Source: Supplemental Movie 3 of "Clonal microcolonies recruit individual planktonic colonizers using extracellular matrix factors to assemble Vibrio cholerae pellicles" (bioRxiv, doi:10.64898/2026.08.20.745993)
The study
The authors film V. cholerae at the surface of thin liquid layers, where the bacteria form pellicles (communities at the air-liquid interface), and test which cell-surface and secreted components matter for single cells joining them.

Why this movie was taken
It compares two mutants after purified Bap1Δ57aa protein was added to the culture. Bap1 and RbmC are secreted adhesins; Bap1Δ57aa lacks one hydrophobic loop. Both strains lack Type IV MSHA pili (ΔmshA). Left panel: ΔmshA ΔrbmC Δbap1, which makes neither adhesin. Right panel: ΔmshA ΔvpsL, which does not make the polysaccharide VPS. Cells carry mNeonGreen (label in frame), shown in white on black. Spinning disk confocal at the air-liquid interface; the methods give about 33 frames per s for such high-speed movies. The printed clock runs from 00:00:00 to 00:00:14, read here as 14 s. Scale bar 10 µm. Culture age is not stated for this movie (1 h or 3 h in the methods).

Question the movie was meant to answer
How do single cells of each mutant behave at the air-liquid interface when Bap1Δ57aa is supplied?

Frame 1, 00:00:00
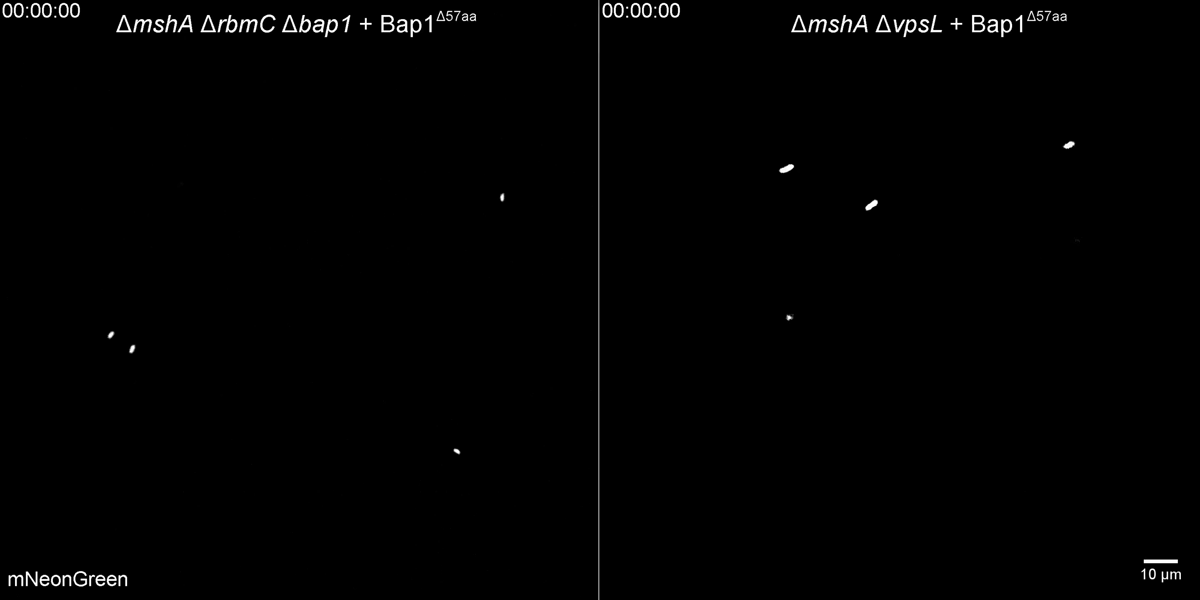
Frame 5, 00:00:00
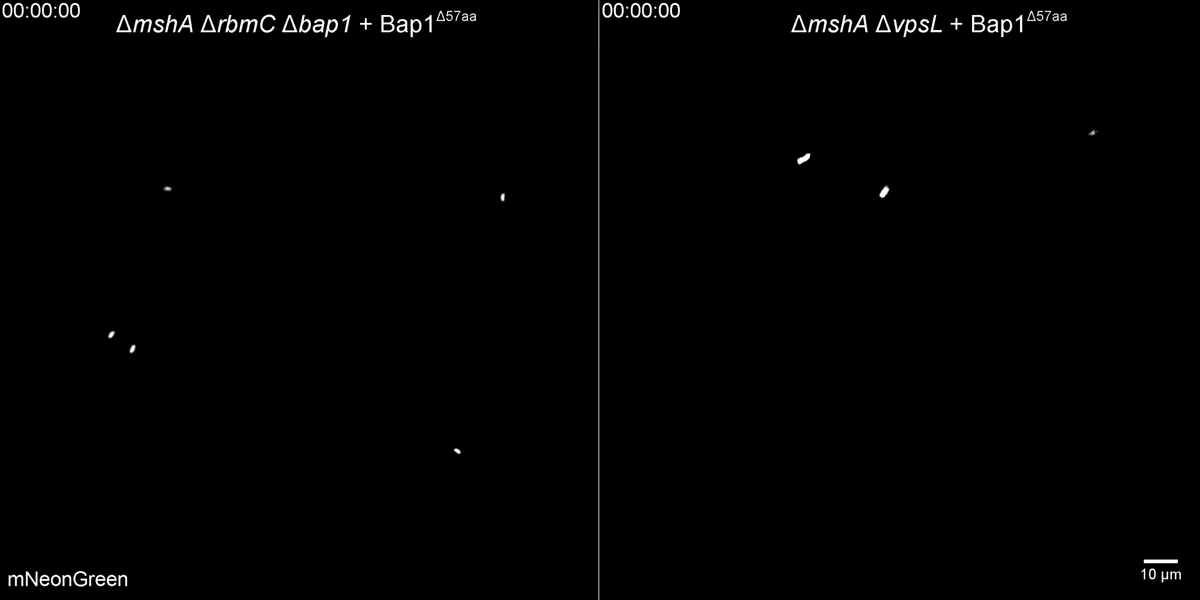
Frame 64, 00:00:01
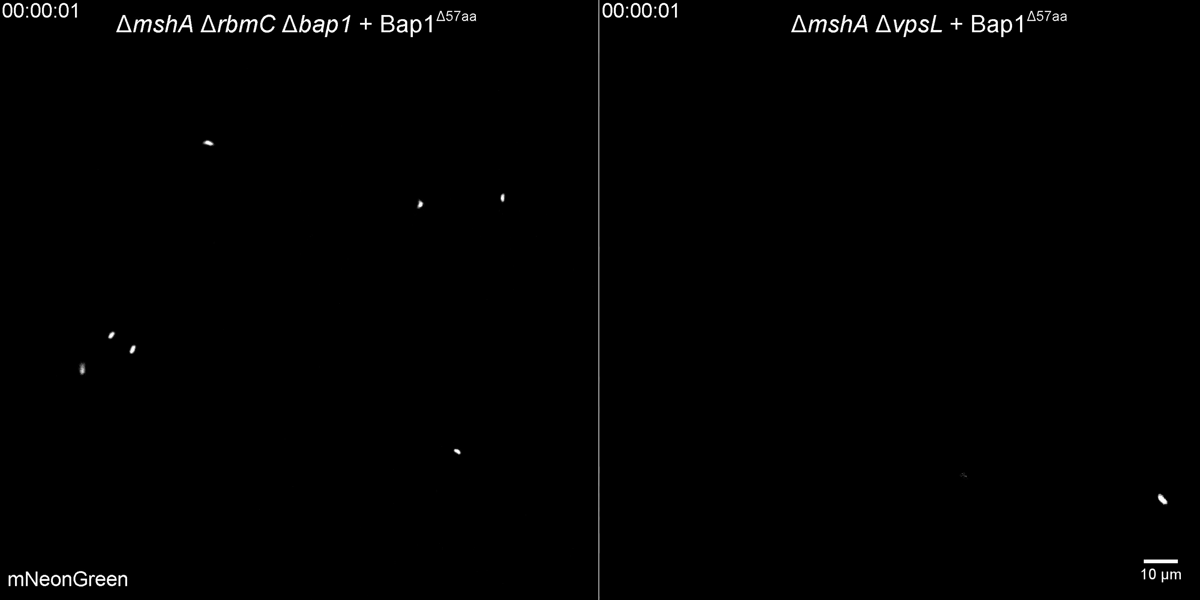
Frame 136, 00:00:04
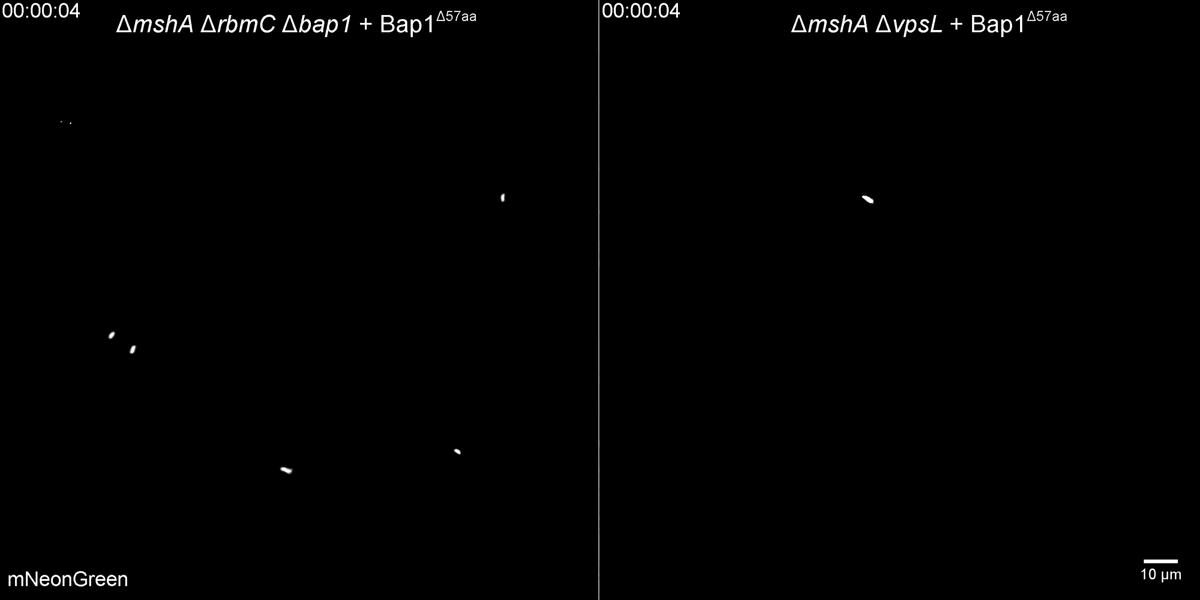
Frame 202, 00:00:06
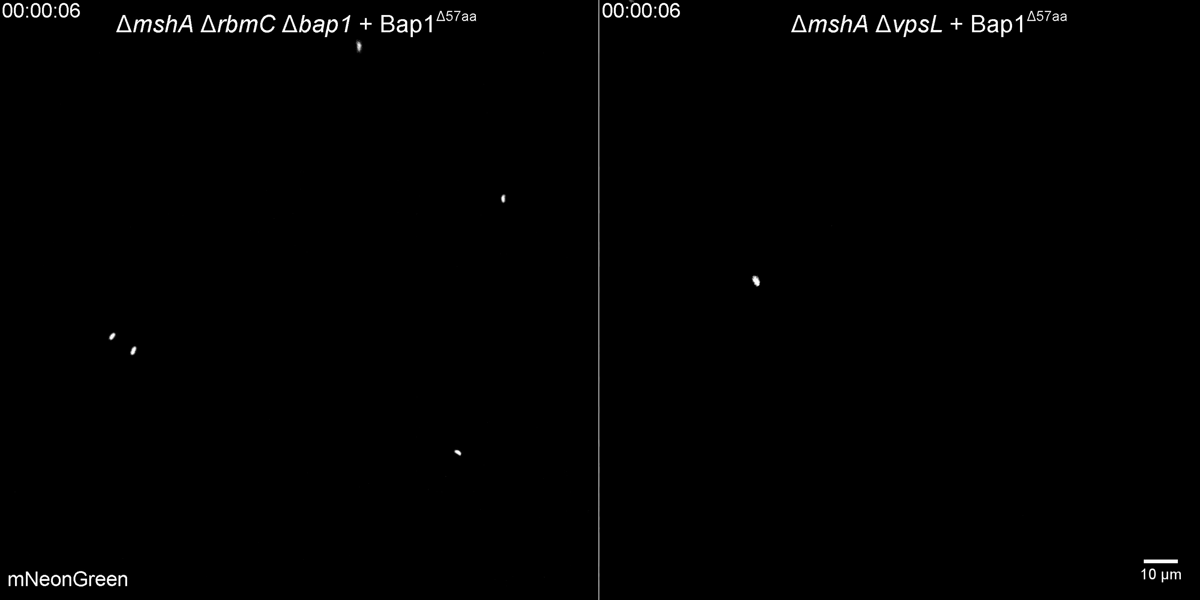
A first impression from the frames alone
Held cells show no lateral or rotational diffusion: the interface may be a solid-like film, not just a sticky fluid boundary. Seen: the same four cells finish within about 0.1 µm of where they began after nearly 15 s, each keeping its angle to within a few degrees, in a sparse field with no visible pellicle. Established: a free micrometre-sized rod in water diffuses several micrometres in 15 s, and a particle trapped at a clean air-water surface can still slide and turn in that plane. Inference: adsorption to a fluid interface does not explain this immobility. The added Bap1Δ57aa, VPS or both may form an unlabelled elastic or very viscous skin that pins the cells long before a visible pellicle exists. The notes discuss grip on the cell but do not ask why the interface itself holds still.

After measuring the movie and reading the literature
Four held cells move as one rigid array
Four of four held cholera bacteria, spread over about 120 µm of a liquid's surface, keep their mutual spacing to within 20 nm over 15 s, which suggests they are fixed in a skin on the liquid, though what the skin is made of, and that it exists at all, was not tested.

The tests that would settle the reader's idea, cell-free beads at this interface with and without Bap1Δ57aa, rheology, or proof of the focal plane, are not in this paper's movies. One measurement here speaks against a no-slip skin: swimmers turn counter-clockwise in 16 of 18 left and 30 of 40 right tracks, the sense reported for slip-like air-liquid surfaces, if the image is not mirrored.

What is seen is firm. A bacterium adsorbed to a clean water surface should slide and turn in it. In the ΔmshA ΔrbmC Δbap1 panel, four of four held cells across about 120 µm do not. Their reported 0.1 µm net movement is almost one shared vector, on top of a shared 0.15 µm shake near 11 Hz. Six of six pair distances change by at most 19 nm over the movie. Relative mean squared displacement does not grow; injected cells diffusing as slowly as 1e-5 µm²/s are recovered, so that is roughly the ceiling. One swimmer crossing one held cell moved it about 6 nm, within error.

What it means is inferred. Tight grip fixes a cell to whatever it grips; it does not fix separate cells to each other unless that thing is itself immobile. A solid-like or extremely viscous interface follows if the plane is the air interface, as the paper states. A coverslip plane is not excluded by the pixels, nor is a local unlabelled raft under these four cells.

Attribution to Bap1Δ57aa or VPS is weaker. In Movie 5, 23 of 30 WT cells without added protein keep their relative places within 0.1 µm while the field drifts 0.74 µm; for ΔvpsL it is 9 of 31. Both strains creep measurably, unlike the four cells here, so the array is not perfectly elastic or not all grips are firm. Both also have pili. With BSA, specks and colonies keep their layout for hours at micrometre precision. One pair of WT objects in Movie 4 did move relative to each other. The Methods register images by beads adsorbed at the interface from LB, which presupposes a held pattern, but in pre-conditioned wells. A generic skin fits most of this best; it is not shown.

The paper plots held fractions (Fig S2B) and each cell's 'rigidity' (Fig S4), crediting the cell's grip. I found no relative-motion analysis. Nearest known is tracer arrest in P. aeruginosa films at oil-water interfaces; mature V. cholerae pellicles are known elastic films. What remains new is the early, sparse, air-liquid case.

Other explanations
1. Cells are on the coverslip or another solid (about 0.2). For: immobility is trivial there; nothing in the pixels marks the plane. Against: paper places the movie at the air-liquid interface; Fig S2A has ΔmshA cells peaking at z = 0 there, and Fig S2B has held cells depend on VPS plus adhesin, though that dependence could also hold on glass; CCW turning is opposite to the CW reported at solid walls, if unmirrored; the 11 Hz shake could be surface or stage.
2. Skin made specifically by Bap1Δ57aa and/or VPS (0.20, included above). For: Fig S2B. Against: that shows grip, not film; Movie 5 WT and Movie 2 BSA need no added protein; Bap1Δ57aa loses localisation at glass (a different surface).
3. Registered movie (about 0.03). Against: 0.25 µm frame-to-frame common motion remains and a shift correction cannot fix six pair distances.
4. Simple fluid interface with some other restraint, e.g. contact-line pinning, unseen unlabelled debris or raft (about 0.1). Pinning limits roll, not sliding; a local raft of unlabelled matrix spanning these cells cannot be excluded with n = 4.

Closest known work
Nearest opened: PMC5736630, Films of Bacteria at Interfaces. Tracer beads at a P. aeruginosa PAO1 hexadecane-water interface go from moving to arrested, read as an elastic film. Same: arrest of tracers implies a solid-like interface. Differs: oil-water, other species, interface ages over about 10^4 s, beads. Left as new: arrest seen among sparse single V. cholerae cells at an air-liquid surface with no visible pellicle.
PMC8157956 (opened) and PMC9561665 (opened): mature V. cholerae pellicles are elastic films; RbmC/Bap1 keep them at the interface. Same species and proteins; later stage, medium-oil interface.
PMC10102183 (opened): Bap1 as 'double-sided tape'; explains grip, not interface rigidity.
PMC5822344 (opened): E. coli at an air-liquid surface mostly swim CCW and colonies raft freely; a locked surface is not general. It cites Morse 2013 on adsorbed molecules changing slip.
Morse 2013 and Hollenbeck 2014 were not found by search and not read. Solid-like protein films at fluid interfaces: search abstracts PMC12753246, not opened.

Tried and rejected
- First crop missed the cells; coordinates taken from the median image instead.
- First swimmer tracker crashed; rerun. Its 'static' tracks at y = 10 are clock digits; cell A's broken track is the passing swimmer.
- Swimmer turning as a test of a VPS-made no-slip film: CCW bias in both panels and in Movie 4, so no VPS effect shown and the sign is against a no-slip skin unless the image is mirrored.
- Movie 5 affine fits drop the worst 20% of cells when fitting strain, so the strain values describe the coherent majority.
- Movie 4 3 h and 7 h panels had 0 and 1 usable held green objects.
- Movies 1 and 2: blob matching is coarse; the zero residual at the last Movie 2 step is not used.
- Culture age (1 or 3 h) could not be determined.

